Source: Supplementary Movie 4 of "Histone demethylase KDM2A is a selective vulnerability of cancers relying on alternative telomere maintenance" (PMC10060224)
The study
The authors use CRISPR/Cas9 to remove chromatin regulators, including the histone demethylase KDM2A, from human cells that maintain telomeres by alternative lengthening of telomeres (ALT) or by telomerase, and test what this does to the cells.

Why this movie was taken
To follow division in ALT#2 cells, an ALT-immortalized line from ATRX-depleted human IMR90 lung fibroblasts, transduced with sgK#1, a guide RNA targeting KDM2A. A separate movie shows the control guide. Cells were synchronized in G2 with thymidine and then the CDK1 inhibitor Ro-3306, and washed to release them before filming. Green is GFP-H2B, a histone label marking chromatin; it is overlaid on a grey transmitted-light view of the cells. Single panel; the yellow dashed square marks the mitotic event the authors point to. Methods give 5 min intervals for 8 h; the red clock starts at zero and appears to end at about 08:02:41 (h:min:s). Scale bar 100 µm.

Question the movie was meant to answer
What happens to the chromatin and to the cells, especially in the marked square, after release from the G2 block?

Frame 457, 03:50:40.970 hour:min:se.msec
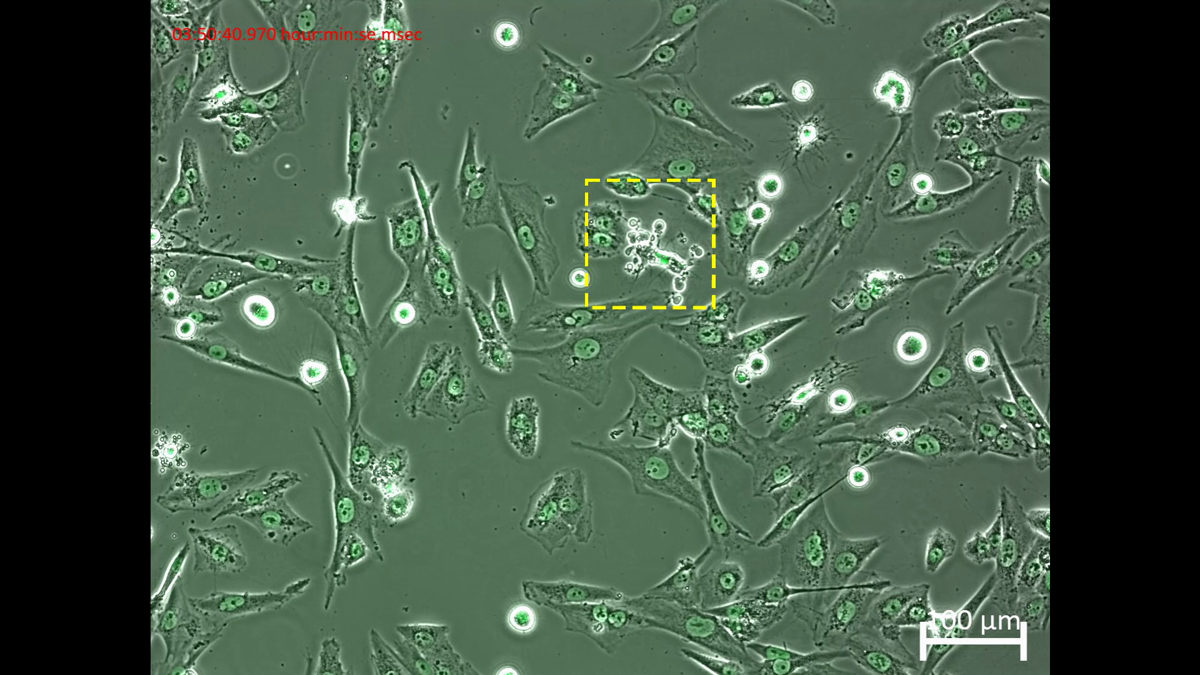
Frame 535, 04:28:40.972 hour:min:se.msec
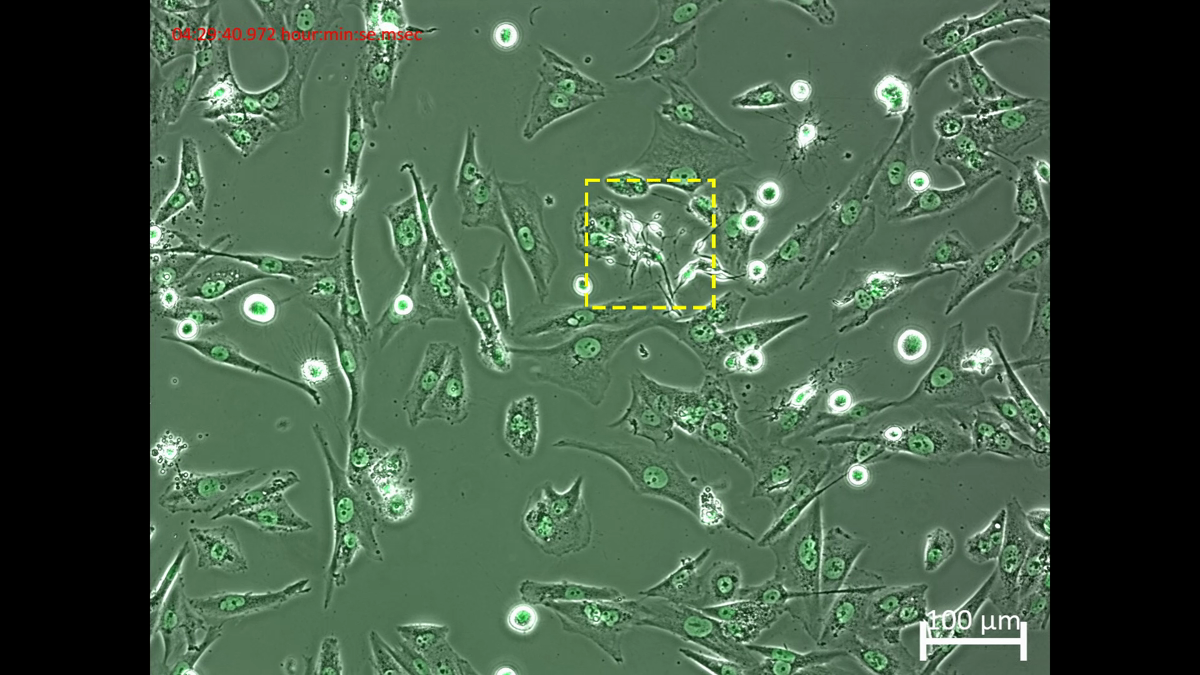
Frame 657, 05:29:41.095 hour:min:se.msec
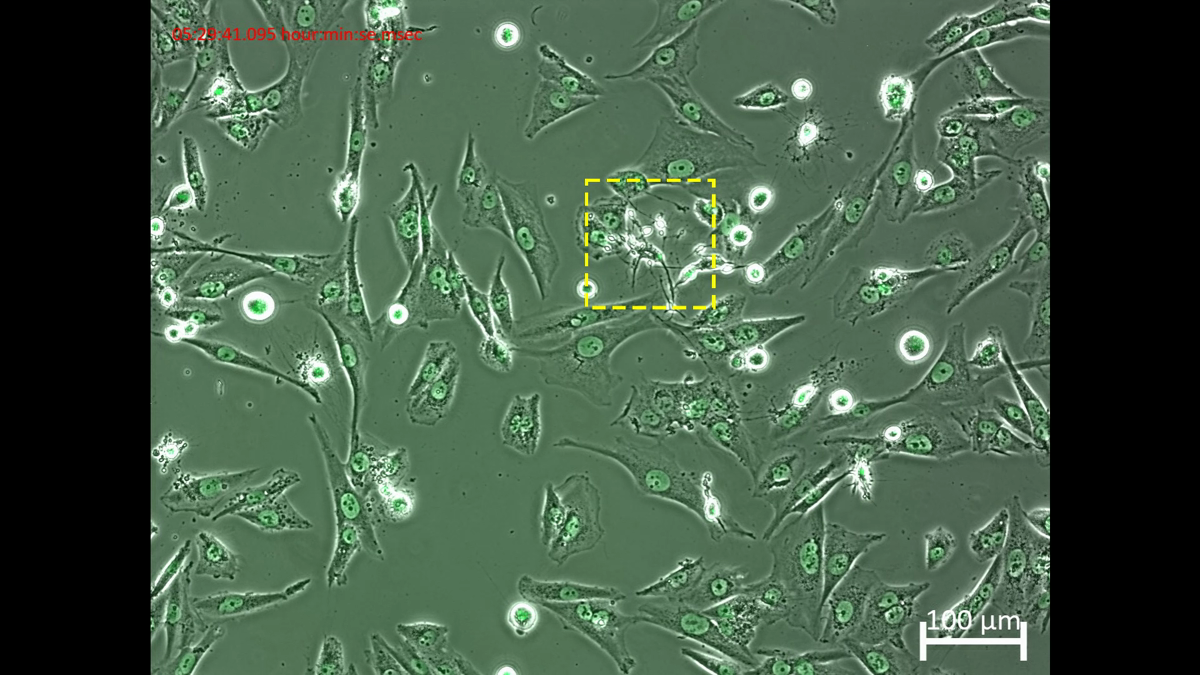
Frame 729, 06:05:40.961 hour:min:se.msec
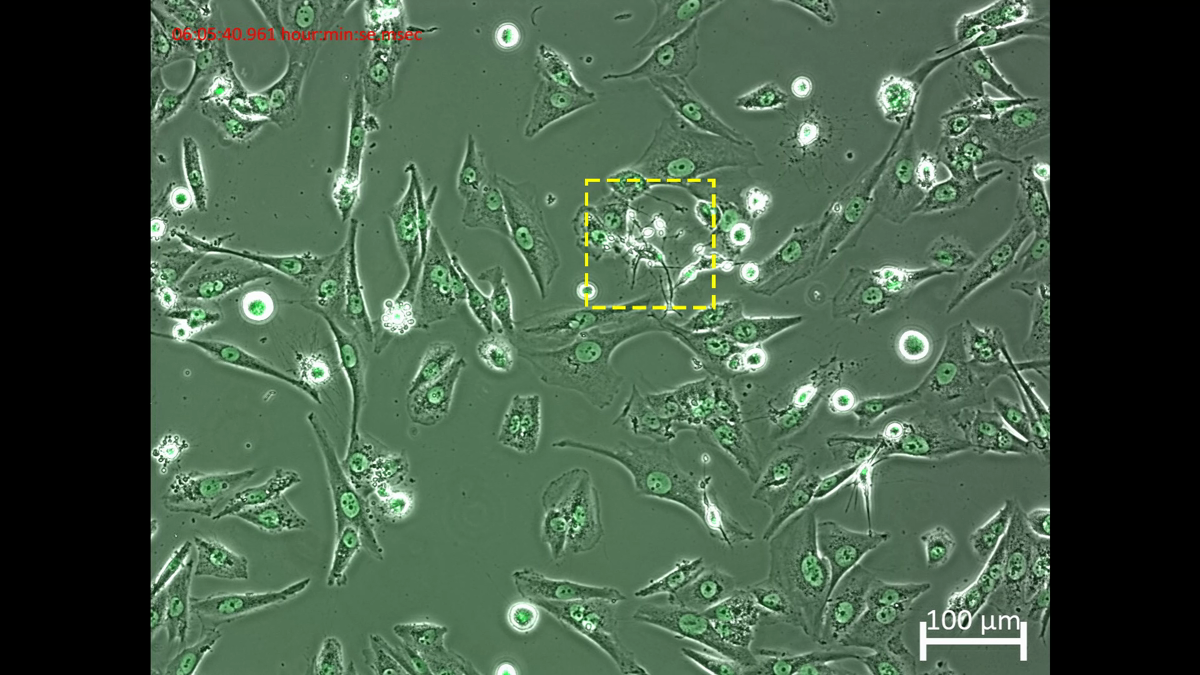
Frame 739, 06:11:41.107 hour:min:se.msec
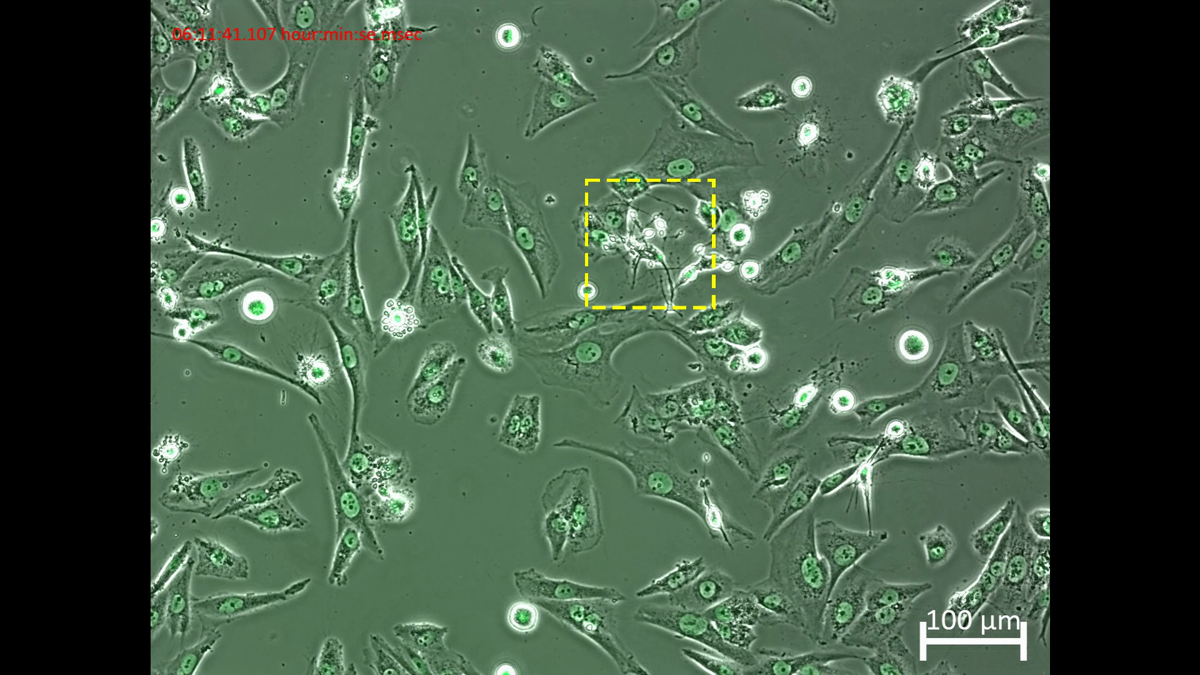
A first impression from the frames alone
A narrow metaphase plate persists for nearly three hours and never scatters before death. Seen: the top-centre cell holds a narrow H2B bar from about 3:50-4:05 until it is a rosette at about 6:53, with no separation. The marked cell's bar forms at about 1:44 and has broadened by about 3:05. Established: long metaphase delay can scatter chromatids through cohesion fatigue. Inference: two kinds of block may be present. In one, chromatids slip apart under spindle pulling. In the other, something extra, such as unresolved ALT telomere entanglement or weak spindle force, keeps the plate tight. Plate persistence could separate a linkage defect from simple checkpoint delay.

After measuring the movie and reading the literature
One tight chromosome plate held until cell death
In one cell of a movie of KDM2A-guide cells the chromosomes stayed lined up in a narrow band for about three hours and then the cell died, whereas in the authors' marked cell the band broadened over about an hour before death; single-plane images cannot tell true loosening from a turned plate, and both kinds of death have been described before.

The tests that would decide the cause (3D plate shape, kinetochore spacing, telomere and spindle labels, checkpoint override) cannot be run on this movie. What follows is a description of one cell, 1 of 23 tracks, set against the authors' marked cell.

Cells blocked in metaphase can lose their plate, because spindle pull gradually separates sister chromatids. The first reader saw one cell in the KDM2A-guide ALT#2 movie that did not: its plate stayed narrow until death, while the marked cell's broadened.

The pixels bear out the first part. With the green histone signal separated from the phase image, the top cell goes from a round mass (11 by 12 px at 95 min) to a bar of 6 by 12 px at 230 min and about 5 by 11-12 px until 410 min, an unbroken 198 min run without separation before blebbing. Phase narrows too, at every threshold tried. The marked cell has a green bar of 7 by 13 px at 125-140 min that widens to 11 by 14 px at 200 min, just before death, but its phase outline stays round throughout. That conflict suggests an oblique plate, partly in focus.

In both cells length barely changes while width does, as a tilting disc would give; against tumbling, the top bar's angle is steady for hours. Tilt, late congression and cohesion fatigue cannot be separated. Nor do other cells fall into two neat classes: track 3 broadens after a 75 min bar yet is still there at 480 min, and track 8 divides into about four.

No bar of three hours was detected in three other movies (longest 45, 48, 105 min), but only five tracks there lasted three hours, so absence is weakly tested. Control cells also stay round for hours and some die.

The source paper reports aberrant mitosis and mitotic death, with stills of plates and fragments; the parts I read do not measure plate persistence or classify deaths. The distinction is in print: Masamsetti and colleagues describe mitotic death with dispersal (Type 1, cohesion fatigue) and by collapse without dispersal (Type 2, telomere deprotection). Strengthened cohesion can leave a persisting plate, and PIASgamma loss gives prolonged metaphase with catenated sisters.

My judgement: the bar is real in one cell; ordinary variation in blocked metaphase, with or without tilt, is most likely (75%, inference). A telomere-linkage block is possible but untested (about 7%).

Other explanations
The rivals concern different parts of the observation and can overlap, so the figures do not sum to one.
1. Tilt: the same kind of plate seen edge-on (top) and turning towards face-on (marked). For: length nearly fixed while width changes in both; marked chromatin round in phase throughout; fluorescence offset to one side. Against: the top bar's angle is steady for hours, so that cell was not tumbling. About 45% as main cause of the marked cell's broadening.
2. Cohesion fatigue in the marked cell. For: broadening late in arrest, before death; published control cells scatter at 78±25 min in mitosis. Against: no single chromatids or off-plate masses resolved; phase shape does not change. About 35% for the broadening.
3. Late congression in the top cell: the round-to-bar change at 200-245 min is chromosomes arriving, making metaphase about 3 h long. About as likely as tilting; undecided.
4. Unresolved ALT telomere linkage or other catenation. For: the source paper's declustering defect; SUMO-ligase precedent. Against: no telomere, kinetochore or tubulin signal; one cell; not established that telomere links would keep a whole plate tight. About 10%.
5. Weak spindle force. Untestable here; about 10%.
6. Ro-3306/thymidine or light damage. For: some control cells arrest long or die. Against: the paper scores far more aberrant mitosis with the KDM2A guide. May contribute.
7. Terminal compaction: phase-dark area falls 111 to 78 px from 360 to 410 min. May explain the last narrowing, not the bar at 230 min.
8. Display artefact: rejected for the top cell (colour and phase both narrow); not fully rejected for the marked cell, where only colour changes.

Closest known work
PMC6748914 (opened), nearest: H2B-imaged replication-stressed cells die by Type 1 (dispersal just before death; cohesion fatigue) or Type 2 (collapse/condensation without dispersal; linked to telomere deprotection, independent of cohesion fatigue). Same: two chromatin fates before mitotic death. Differs: aphidicolin/hydroxyurea in HT1080 6TG, no KDM2A; no plate-width trace in passages read. What is left as new: only a width trace of one such cell in a KDM2A-guide ALT line.
PMC3149067 (opened): extended metaphase leads to scattering after variable time; with strengthened cohesion cells died or kept an observable plate. Also shows plate rotation. Differs: defined blocks, mainly HeLa/RPE1.
PMC1762334 (opened): loss of the SUMO ligase PIASgamma gives prolonged metaphase, overcondensed chromosomes, sisters held by catenation even without cohesin. Differs: HeLa, centromere DNA catenation.
PMC3492190 (not opened, abstract opening only): cohesion fatigue during APC/C inhibition.
PMC6959610 (not opened, abstract opening only): ATRX and sister-telomere cohesion.

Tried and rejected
Phase shape alone gave no bar in the marked cell; separating the green signal showed one, and the two remain in conflict. Rejected as causes of the top cell's bar: threshold choice, the 115 min focus step, clipping. Whole-cell tumbling of the top cell after 185 min not supported. Track durations kept only as rough guides: tracks break up, include debris and start late in movie 3. The same bar detector found clear plates in IMR90-T movies, several followed by division (movie 5 track 5: width 6.3, length 12.1, 48 min; movie 6 track 25: 105 min, then probable division). ALT#1 movies were not measured.

